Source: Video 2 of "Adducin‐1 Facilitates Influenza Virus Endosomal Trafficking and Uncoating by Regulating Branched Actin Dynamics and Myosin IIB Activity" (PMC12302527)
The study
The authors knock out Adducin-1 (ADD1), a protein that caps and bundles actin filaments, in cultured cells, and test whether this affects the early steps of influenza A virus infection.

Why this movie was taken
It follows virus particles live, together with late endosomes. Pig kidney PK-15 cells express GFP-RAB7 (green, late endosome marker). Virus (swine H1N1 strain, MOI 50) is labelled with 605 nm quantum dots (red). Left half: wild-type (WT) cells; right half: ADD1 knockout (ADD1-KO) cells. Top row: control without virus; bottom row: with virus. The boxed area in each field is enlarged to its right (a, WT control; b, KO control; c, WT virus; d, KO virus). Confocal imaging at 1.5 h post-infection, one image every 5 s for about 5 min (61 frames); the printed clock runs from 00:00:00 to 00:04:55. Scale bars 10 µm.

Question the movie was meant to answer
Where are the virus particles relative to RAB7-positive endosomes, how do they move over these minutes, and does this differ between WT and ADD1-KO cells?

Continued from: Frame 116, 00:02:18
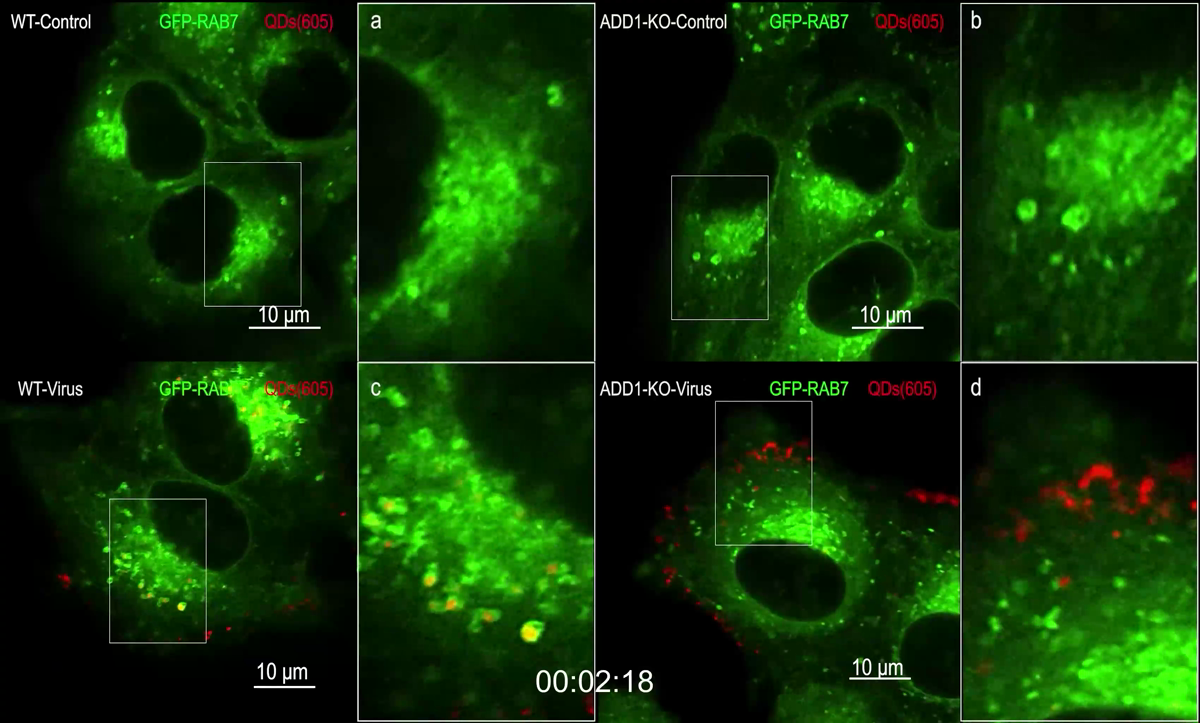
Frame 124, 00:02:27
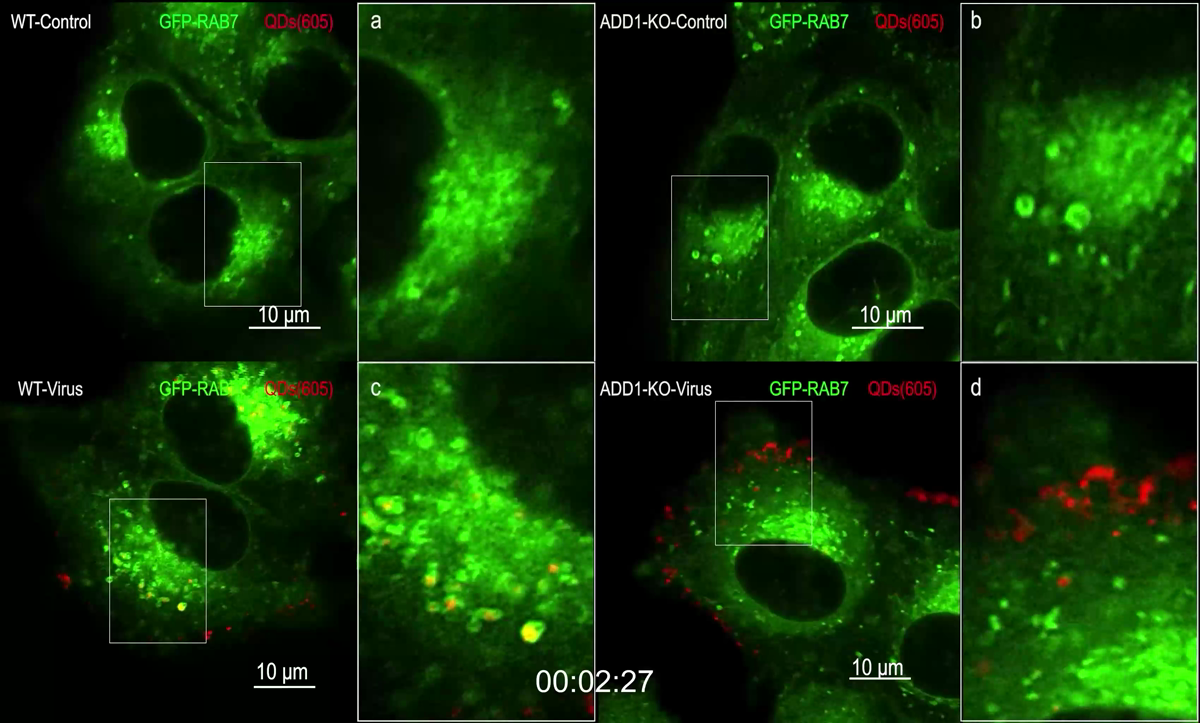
The RAB7 vesicle lets go of the stalled virus in the ADD1-KO cell: by 02:22 it has swung away and joined another RAB7 body about 1 µm off, leaving the lone particle where it was. A much fainter RAB7 spot then shows against the particle's other side. Late endosomes therefore come and go while the virus moves no more than a few tenths of a micrometre, and the marginal clumps keep their arch-and-spot layout. In the WT cell, the brightest virus-loaded endosome stays parked and its neighbours keep their label.

Several RAB7 rings on the WT cluster's far side, away from the virus-loaded endosomes, carry no visible quantum dots. They look brighter at 02:27 only because the whole panel brightens at once, and they were already present before. Visible virus therefore occupies only a subset of this cell's late endosomes.

In the uninfected knockout, the vacuole again shows an open lumen and the body beside it a clearer ring, with a gap still between them. The narrowing noted at 02:18 was therefore probably tilt, focus or brief deformation rather than lasting shrinkage.

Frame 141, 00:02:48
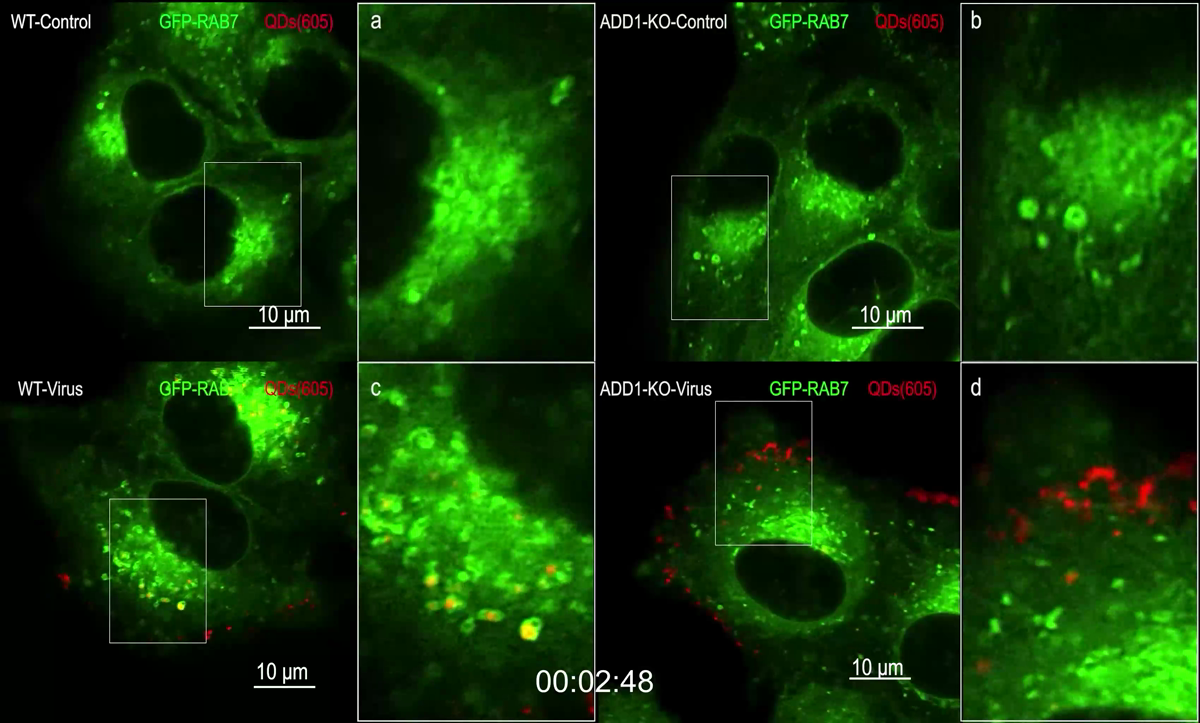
The clearest transport step in this interval is in the uninfected WT cell. The RAB7 pair outside the perinuclear cluster jumps about 1 µm farther from it between 02:31 and 02:34, then stays near its new position while changing from two-lobed to compact and back to elongated. A quick step followed by a pause fits a short motor-driven run, probably kinesin, though diffusion or focus cannot be excluded. The reshaping could be two tethered endosomes rotating, or one compartment tubulating.

In the ADD1-KO cell, virus makes no comparable step inward. The marginal clumps keep their arch-and-spot layout, and the lone particle drifts about half a micrometre, mostly sideways. The faint RAB7 spot beside it comes to overlap its quantum-dot signal by about 02:43, centres 0.3–0.4 µm apart, close to what this image can resolve. This could be docking, entry into a dim RAB7 compartment, or overlap in depth; no ring is visible. A RAB7 structure just deeper in stays branched, so endosomes close to the stalled particle are still remodelling.

In the WT cell, virus-loaded late endosomes keep their cargo and spacing.

In the uninfected knockout, the vacuole and its neighbour end slightly closer but still separate, with no fusion.

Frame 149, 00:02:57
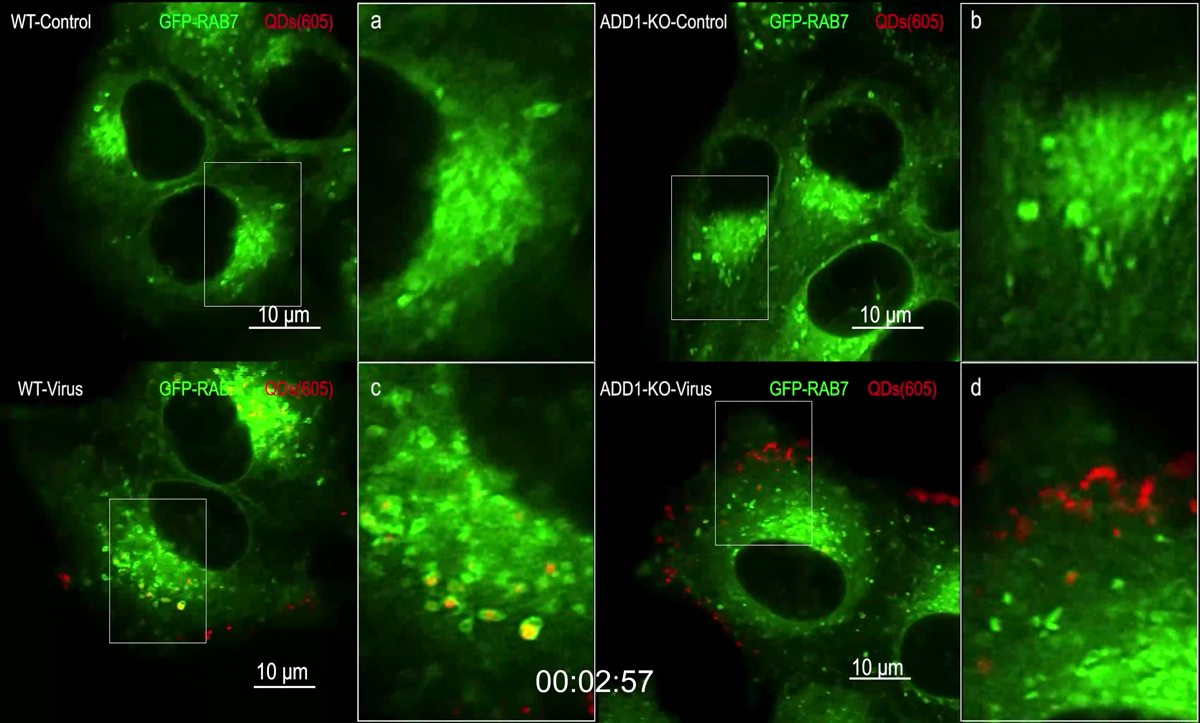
The clearest transport is again in the uninfected WT cell. The RAB7 body that had stepped away from the perinuclear cluster turns back, moving about 1.5 µm toward it over 9 s and becoming elongated across its former axis. Outward then inward movement fits the dynein–kinesin competition known for late endosomes (PMC9845747), though the motors are not labelled and identity rests on position. Meanwhile a bright RAB7 body in the cluster's tail starts moving outward along the nuclear edge, about 0.5 µm by 02:57.

In the uninfected knockout, a small RAB7 body closes on the one beside the vacuole, presses against it by 02:52, and is no longer separate by 02:57. This could be docking, fusion or overlap in depth. The curved RAB7 structure and bodies below the vacuole draw into short files running away from the cluster, while the vacuole's lumen fills in, probably from tilt or focus.

Virus in the ADD1-KO cell does not share this mobility: the marginal clumps and the lone particle stay put, although the faint RAB7 spot still overlaps the particle. In WT, virus-loaded endosomes remain parked with their cargo.

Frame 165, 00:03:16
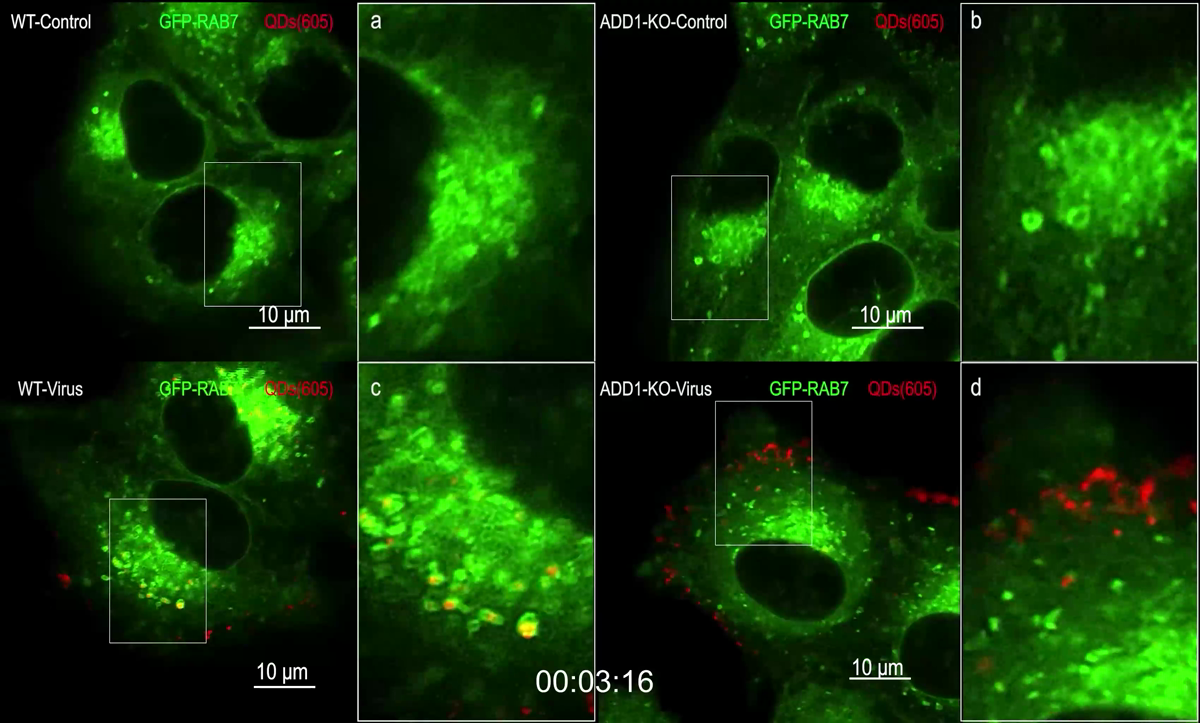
A late endosome in the uninfected WT cell makes this interval's clearest move. The bright RAB7 body in the tail of the perinuclear cluster travels about 1.6 µm farther out along the nuclear edge by 03:07, in two successive steps of about 0.8 µm, then creeps less than half a micrometre more. A directed run of some 0.16 µm/s that ends in a pause is probably microtubule-motor transport. The body outside the cluster that had turned back goes no farther inward and rounds into a small ring, so that return was also brief.

In the uninfected knockout, the small body that had vanished against the one beside the vacuole reappears on its far side at 03:02 and separates by 03:07, if it is the same body, so that contact was passage or docking and not fusion. The larger one opens into a clear ring by 03:16. The short files below the vacuole disperse.

In the infected WT cell, virus-loaded endosomes stay parked. Faint quantum-dot spots become visible deeper in the cluster, more likely through focus or blinking than fresh arrival, since no inward track leads to them.

In the ADD1-KO cell, the marginal clumps and the lone particle make no inward progress, and the faint RAB7 spot stays against the particle without forming a ring. A RAB7 spot again overlaps a virus patch at the margin from 03:07.

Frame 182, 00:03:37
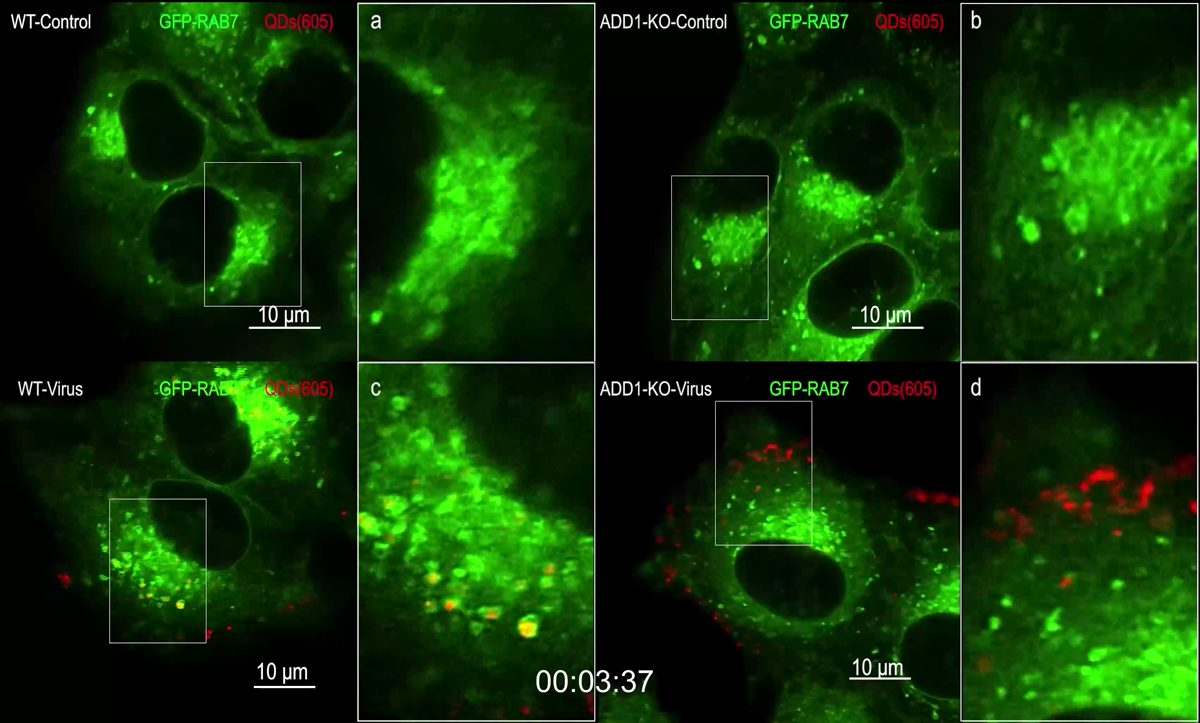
Virus retention in the ADD1-KO cell continues over 21 s: the marginal clumps keep their layout, and the lone particle inside them stays within a fraction of a micrometre. The small RAB7 spot stays pressed against it, about 0.5 µm between centres, slightly brighter than before and still not a ring around it. RAB7 contact of this length without inward travel points to missing transfer or missing transport, not to late endosomes failing to reach the virus. At the margin, another RAB7 spot wanders over the virus clump.

In the infected WT cell, the brightest virus-loaded endosome stays parked. A virus-loaded RAB7 body beside it looks stretched until about 03:26, then more compact, probably brief tubulation or two touching endosomes turning. Its neighbours still carry label.

In the uninfected WT cell, the late endosome that had run out along the nuclear edge holds its new position throughout, supporting a short run followed by tethering. The ringed body outside the cluster drifts less than a micrometre and then becomes faint.

In the uninfected knockout, the vacuole at the cluster's edge keeps an open ring, while the body beside it becomes compact and bright.

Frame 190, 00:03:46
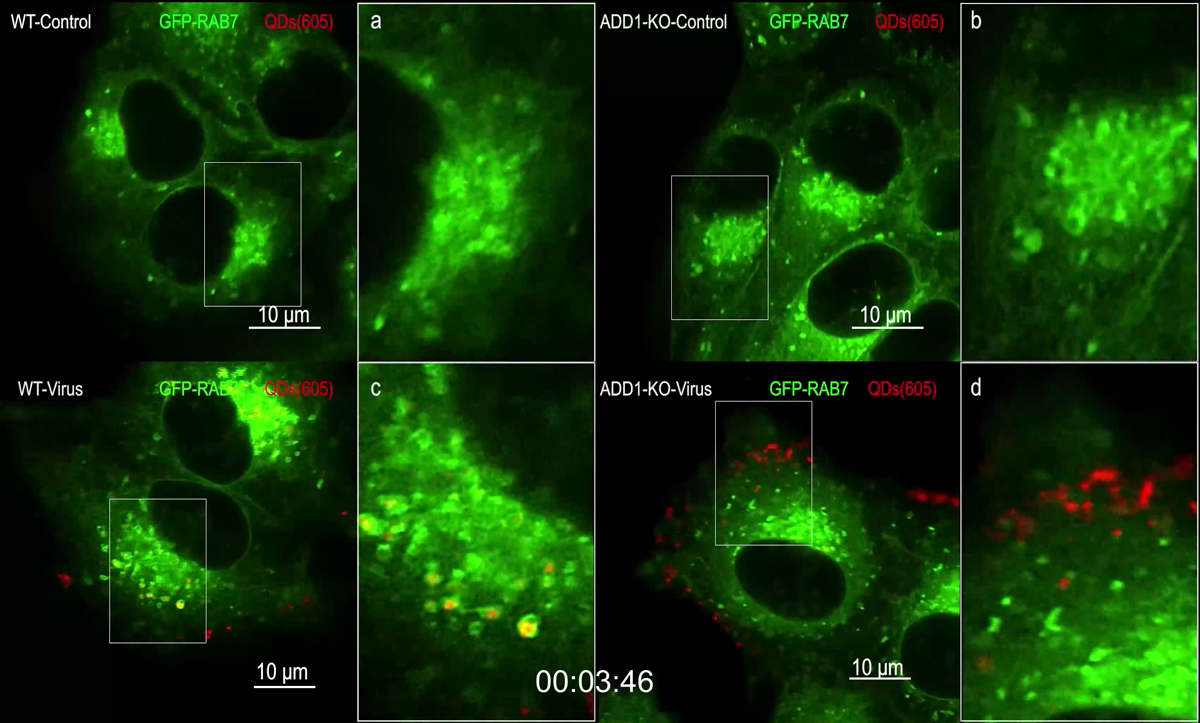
Late endosomes send out fine extensions in this interval. In the uninfected knockout, a thin, straight RAB7 strand below the cluster is faint at 03:42 and by 03:46 runs about 4–6 µm away from it. It could be a long tubule or small vesicles lined up on a microtubule; the label cannot separate these. In the infected WT cell, a short RAB7 strand also spans between two virus-loaded endosomes at the cluster's edge, so such extensions occur on cargo-bearing compartments too; both endosomes stay parked with their label.

In the uninfected WT cell, the late endosome parked at the end of the perinuclear tail becomes elongated by 03:42 and stays so, shifting only about 0.3 µm. That fits a tethered compartment being pulled along its long axis, or a short tubule turning into view, and not a new run.

The bright body beside the vacuole in the uninfected knockout ends broader and dimmer, which could be rotation or focus.

In the ADD1-KO cell, the marginal virus clumps and lone particle still hold their places. The RAB7 spot beside the particle is now slightly apart from it, about 0.7 µm, while a RAB7 body deeper in becomes hooked.

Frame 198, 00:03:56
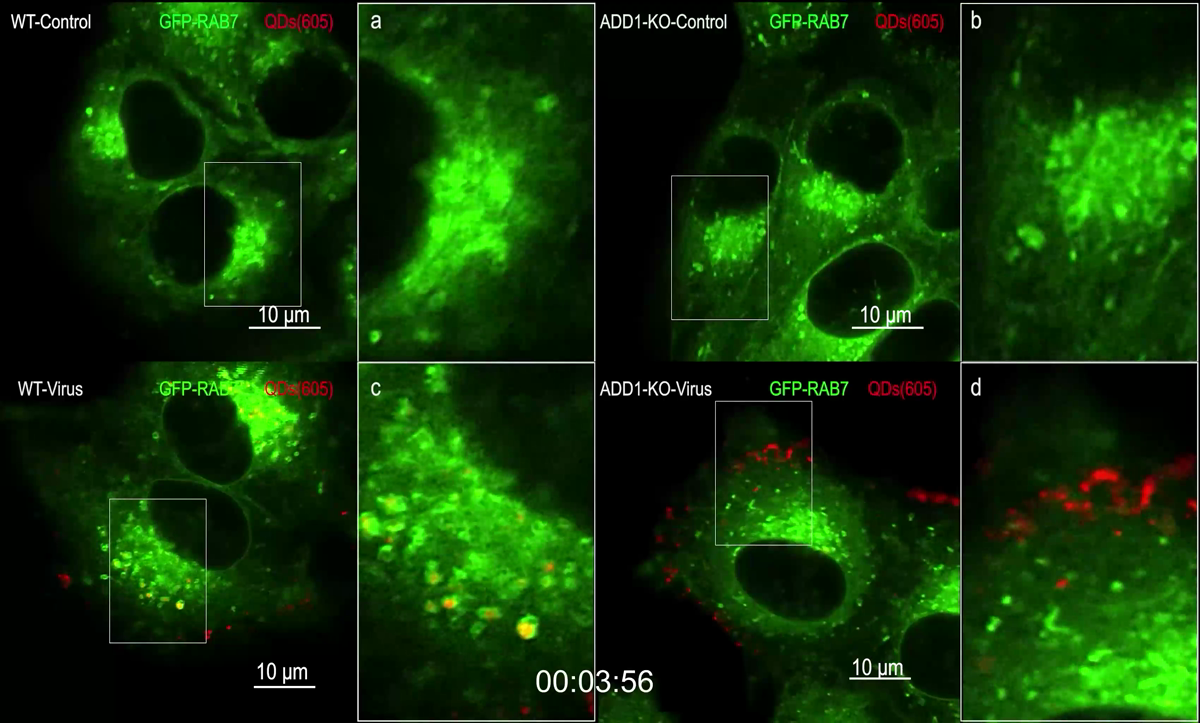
The straight RAB7 strand in the uninfected knockout persists: it is weaker and shorter at 03:51, then clear again at 03:56 on the same line but reaching less far into the cluster. A structure that keeps one straight course for over 10 s while shifting along it is probably a tubule, or a vesicle file, moving along a microtubule, which is not labelled.

In the uninfected WT cell, the RAB7 body at the end of the perinuclear tail moves about 0.8 µm farther out and shortens from its elongated form into a compact body with a faint lumen by 03:56. Stretching and then advancing fits a motor pulling one end of the endosome before the rest follows, though rotation could also shorten it. A RAB7 body outside the cluster becomes visible again by 03:51, elongated, then compacts. It may be the one that faded by 03:37, in which case a focus excursion explains the fading.

Virus in the ADD1-KO cell remains held: the marginal clumps look slightly more joined but do not advance, with a RAB7 spot overlapping their outer part. The lone particle barely moves, its small RAB7 neighbour still beside it. The RAB7 body deeper in stays hooked, its arm lengthening. In WT, virus-loaded endosomes remain parked with their cargo.

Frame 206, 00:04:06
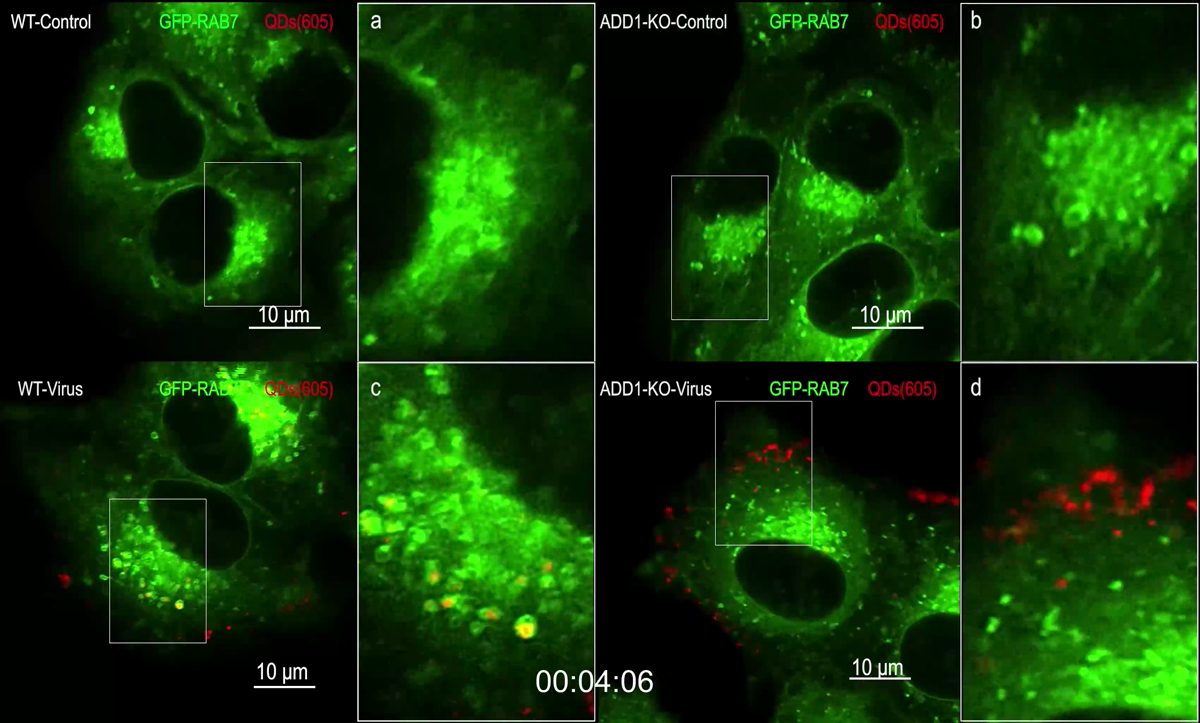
Late endosomes in both uninfected controls keep reshaping and moving. In the knockout, the straight RAB7 strand is still present, and by 04:06 its upper end has retreated from the cluster while the strand lies farther out on the same line, so the tubule or vesicle file is travelling away from the nucleus. In WT, the RAB7 body outside the cluster becomes two-part at 04:01; by 04:06 a compact RAB7 body lies about 1.9 µm farther out and the remainder is dim, as if one part ran outward, although the identification rests on position. A RAB7 body at the nuclear edge, opposite the cluster's tail, stays drawn out as a short strand. The endosome at the tail's end stays nearly in place.

The smaller ringed body beside the knockout vacuole becomes compact, with a neighbour pressed against its side. This could be rotation of a tethered pair, and fusion or division is not shown.

In the infected knockout cell, the arm of the hooked RAB7 body gives way to a separate small RAB7 body where its tip had been, while the main body stays put; the arm probably broke, though a passing vesicle could look the same. At the margin a RAB7 spot overlaps the virus clump, and the lone particle holds still. In WT, virus-loaded endosomes remain parked with their cargo.

